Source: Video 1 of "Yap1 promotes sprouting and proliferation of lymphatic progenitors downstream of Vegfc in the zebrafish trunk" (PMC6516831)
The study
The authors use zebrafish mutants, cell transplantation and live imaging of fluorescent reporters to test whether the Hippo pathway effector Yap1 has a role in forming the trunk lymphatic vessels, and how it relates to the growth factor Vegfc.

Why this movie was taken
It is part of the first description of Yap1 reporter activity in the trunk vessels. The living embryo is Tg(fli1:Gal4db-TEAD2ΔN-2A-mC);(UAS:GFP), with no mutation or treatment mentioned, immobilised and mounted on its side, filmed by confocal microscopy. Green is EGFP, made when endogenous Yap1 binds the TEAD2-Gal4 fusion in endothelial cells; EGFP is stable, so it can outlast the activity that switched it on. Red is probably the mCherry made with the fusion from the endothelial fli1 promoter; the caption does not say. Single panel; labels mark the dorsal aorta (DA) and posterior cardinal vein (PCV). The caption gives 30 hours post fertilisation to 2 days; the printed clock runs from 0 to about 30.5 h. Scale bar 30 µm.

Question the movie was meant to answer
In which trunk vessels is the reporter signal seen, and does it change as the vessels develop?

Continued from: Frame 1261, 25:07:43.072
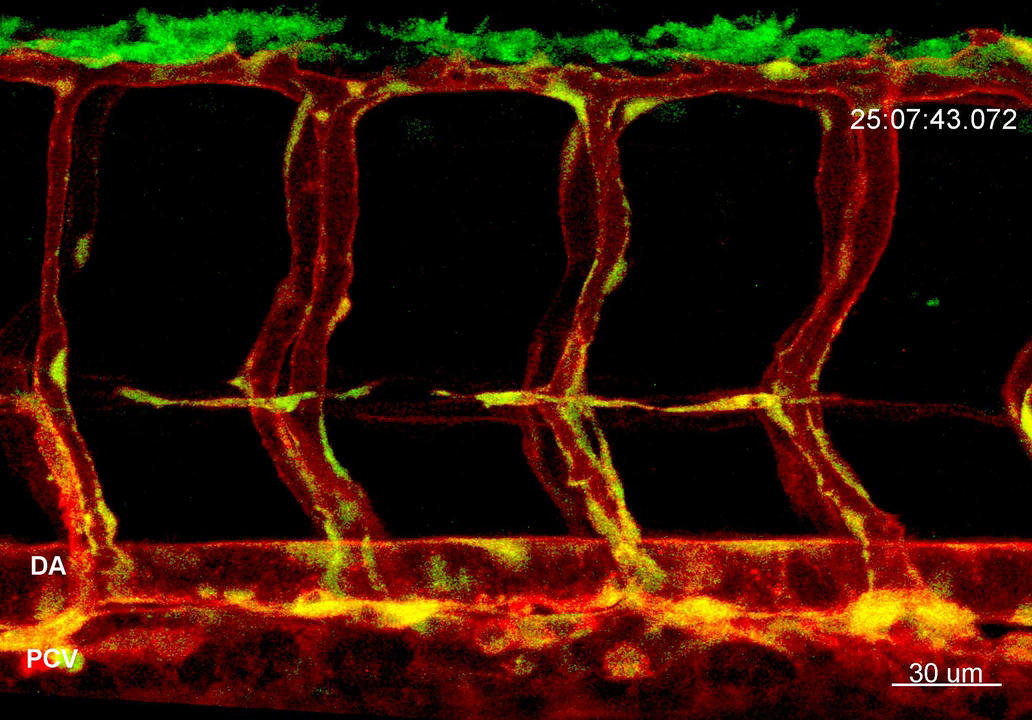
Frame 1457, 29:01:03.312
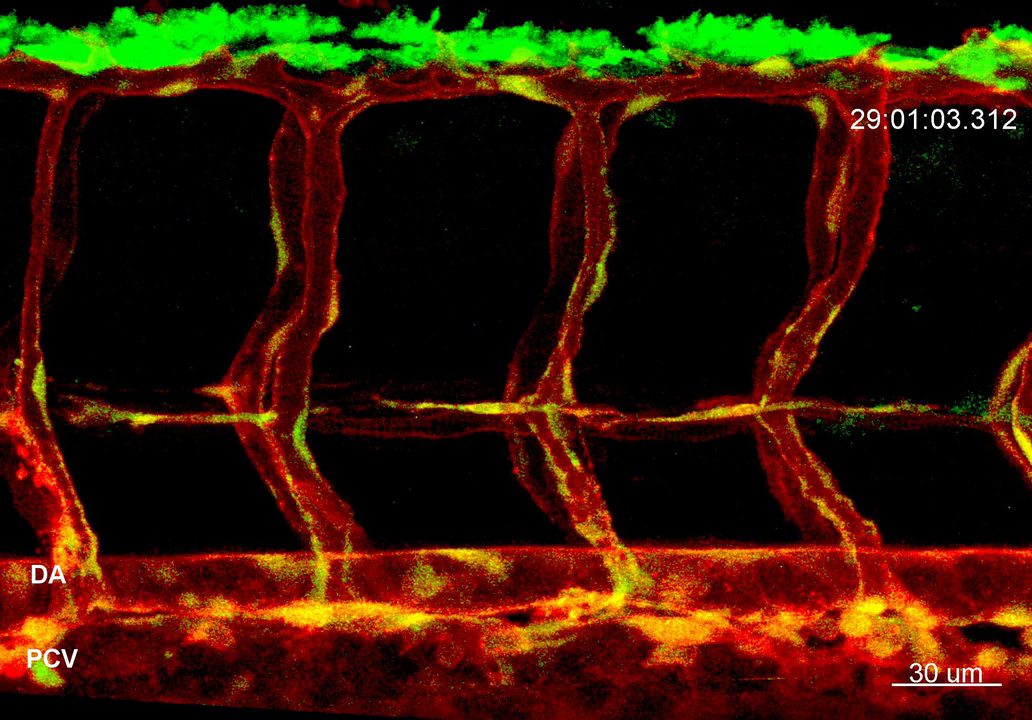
Lymphatic precursors resume moving along the horizontal myoseptum, which suggests the earlier slow phase was a pause. The third segment's cell remains anchored by an EGFP-rich swelling until 28:07; by 29:01 most of its EGFP lies in the strand outside the vessel, another body-follows-process step. The thin fragment on its opposite side fades by about 26:20, so that was probably a retracting process. The fourth segment's cell gains roughly 10 µm, narrowing its gap to the third, and the fifth segment acquires an EGFP-positive extension on its other side late in the interval. In zebrafish generally, such cells later contribute to the thoracic duct and other trunk lymphatics.

Inside the third segment, an EGFP-rich cell shifts dorsally and compacts just below the exit level, probably rearranging and possibly joining the next departure.

EGFP persists in these precursors, but relative to mCherry it slips by about a fifth in the fourth segment's strand, so inheritance and dilution explain it at least as well as continuing Yap1 activity. In the vein, rounded cells come and go while much of the wall stays EGFP-poor. Grainy EGFP-channel signal without mCherry near the myoseptum is probably non-endothelial.

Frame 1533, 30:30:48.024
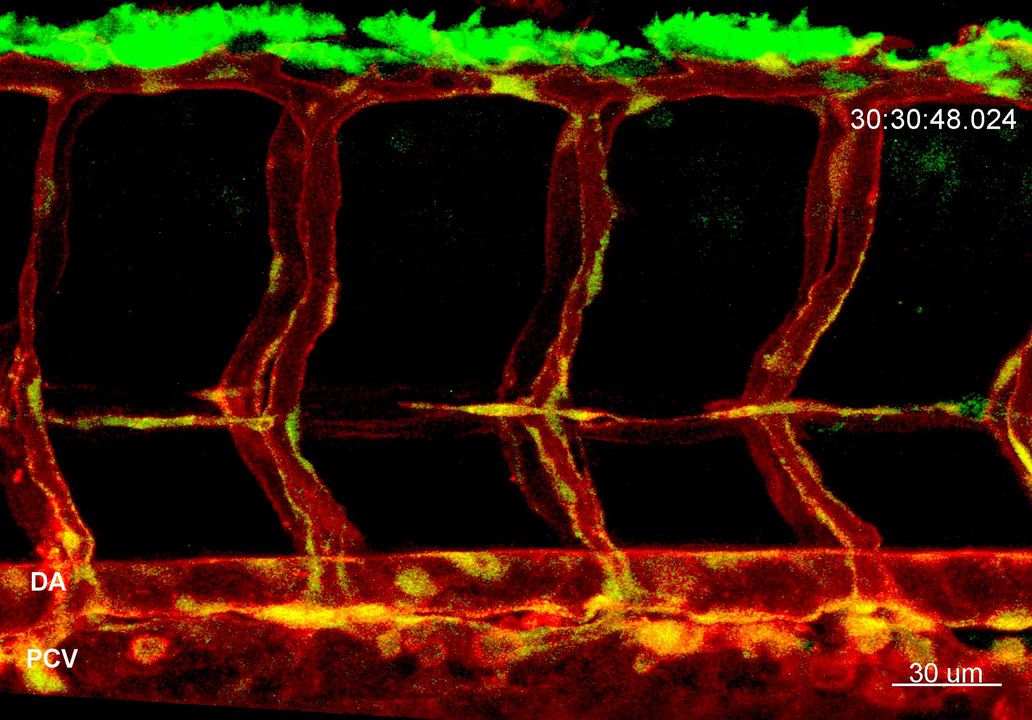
The lymphatic precursors are linking the segments into a chain along the horizontal myoseptum, the likely forerunner of later trunk lymphatics. The third segment's cell spans the gap to the second by about 29:36. Its EGFP-rich body then lies mid-gap while the end at its parent vessel thins, continuing the body-follows-process pattern. The fifth segment's newer extension fills in by 29:36 and reaches close to the next segment. EGFP-rich cytoplasm then withdraws from its older bridge, leaving a thin mCherry thread to the fourth. The fourth's own tip stalls or pulls back slightly, so its gap to the third is no longer closing. These contacts could be adhesion or mere overlap; no lumen is resolved in them.

In the vein, an EGFP-positive cell rounds up by 29:54 and stays near the roof, probably a blood-lineage cell, though dividing endothelium is possible.

Overall, reporter signal is strongest early in the aorta and intersegmental vessels. It ends mainly in scattered wall cells, the aorta–vein boundary and the lymphatic precursors, while the aorta's EGFP has fallen about fivefold relative to mCherry. This fits Yap1 activity in the lymphatic lineage, but stable EGFP cannot show when it began or whether it is needed.

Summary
The trunk first builds arterial vessels, and cells later leave along them to form lymphatic precursors. At 0:00 primary sprouts from the aorta are joining into the dorsal anastomotic vessel. By about 6:52 their cells have divided, stretched and overlapped into continuous vessels, and between about 10:10 and 13:27 lumens open in them. Rounded cells bulge beneath the aorta early on and several then disappear, which fits blood stem cell emergence, but at least one stays in the vein's roof.

From about 8:40, strands linking the vein's roof to intersegmental bases suggest a second, venous wave, known from other work to need Vegfc and Flt4. The clearest is at the third base, where an EGFP-rich process climbs beside the vessel and a cell rises into the segment by 14:03. In the study's sibling movie with a venous and lymphatic lyve1b reporter, labelled sprouts at this position come from the vein and precede the myoseptum cells. Processes project at the horizontal myoseptum from 14:57, and cell bodies follow by 18:14. Probable precursors have left or are leaving three neighbouring segments by 21:14. They slow until about 25:07, resume, and nearly span several segments by 30:30. Their venous origin was not tracked here, and their lymphatic identity is inferred from position and behaviour.

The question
The movie answers this partly. At 0:00 and 6:52 EGFP marks the aorta, intersegmental vessels and dorsal anastomotic vessel, unevenly between cells. The vein wall stays mostly EGFP-poor, with patches near its roof that could be venous endothelium, aortic wall or blood-lineage cells; one such cell divides and spreads at 24:13–25:07. Strands of the presumed venous wave and probable lymphatic precursors carry EGFP as they emerge (10:46, 18:14, 21:14), and the precursors still do at 30:30.

The pattern changes. In the aorta, EGFP relative to mCherry falls steadily, to about half by 10:46 and a fifth by 30:30. By 15:33 the intersegmental and dorsal vessels are largely mCherry-dominated, with EGFP in scattered cells and thin walls. Location is therefore fairly clear. When Yap1 was active is not, because EGFP is stable and inherited, and Yap1's necessity is untested here.

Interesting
1. Precursors stay EGFP-richer than the aorta and lumenised vessels, although they fade too (in the fourth segment's strand, from about 0.9 of mCherry at 20:20 to 0.5 at 29:54). The aorta's decline is surprising, since blood flow is reported to activate Yap1 in zebrafish endothelium [PMC6033906]. An early burst of activity followed by dilution, wall thinning or uneven UAS expression could each explain it. The pattern is clear, the cause is not. A destabilised reporter, with a Yap1-independent Gal4 control and heartbeat blocked, would test this.

2. Precursors probe, pull their bodies along, pause and sometimes withdraw; the fifth segment's cell retreats from one bridge after extending on its other side. They may be choosing between guidance cues or contacts. I am fairly confident of the behaviour, not its cause. Photoconverting single cells and perturbing Cxcl12 locally would help.

3. Rounded EGFP-positive cells beneath the aorta could be haemogenic endothelium with past Yap1 activity. Some vanish abruptly, but one persists as a spot in the vein's roof beside the second segment's strand, so the cluster is probably mixed. EGFP could also be inherited from aortic cells. Co-imaging runx1 or cd41 with a venous reporter and tracking cells in yap1 mutants would test this.

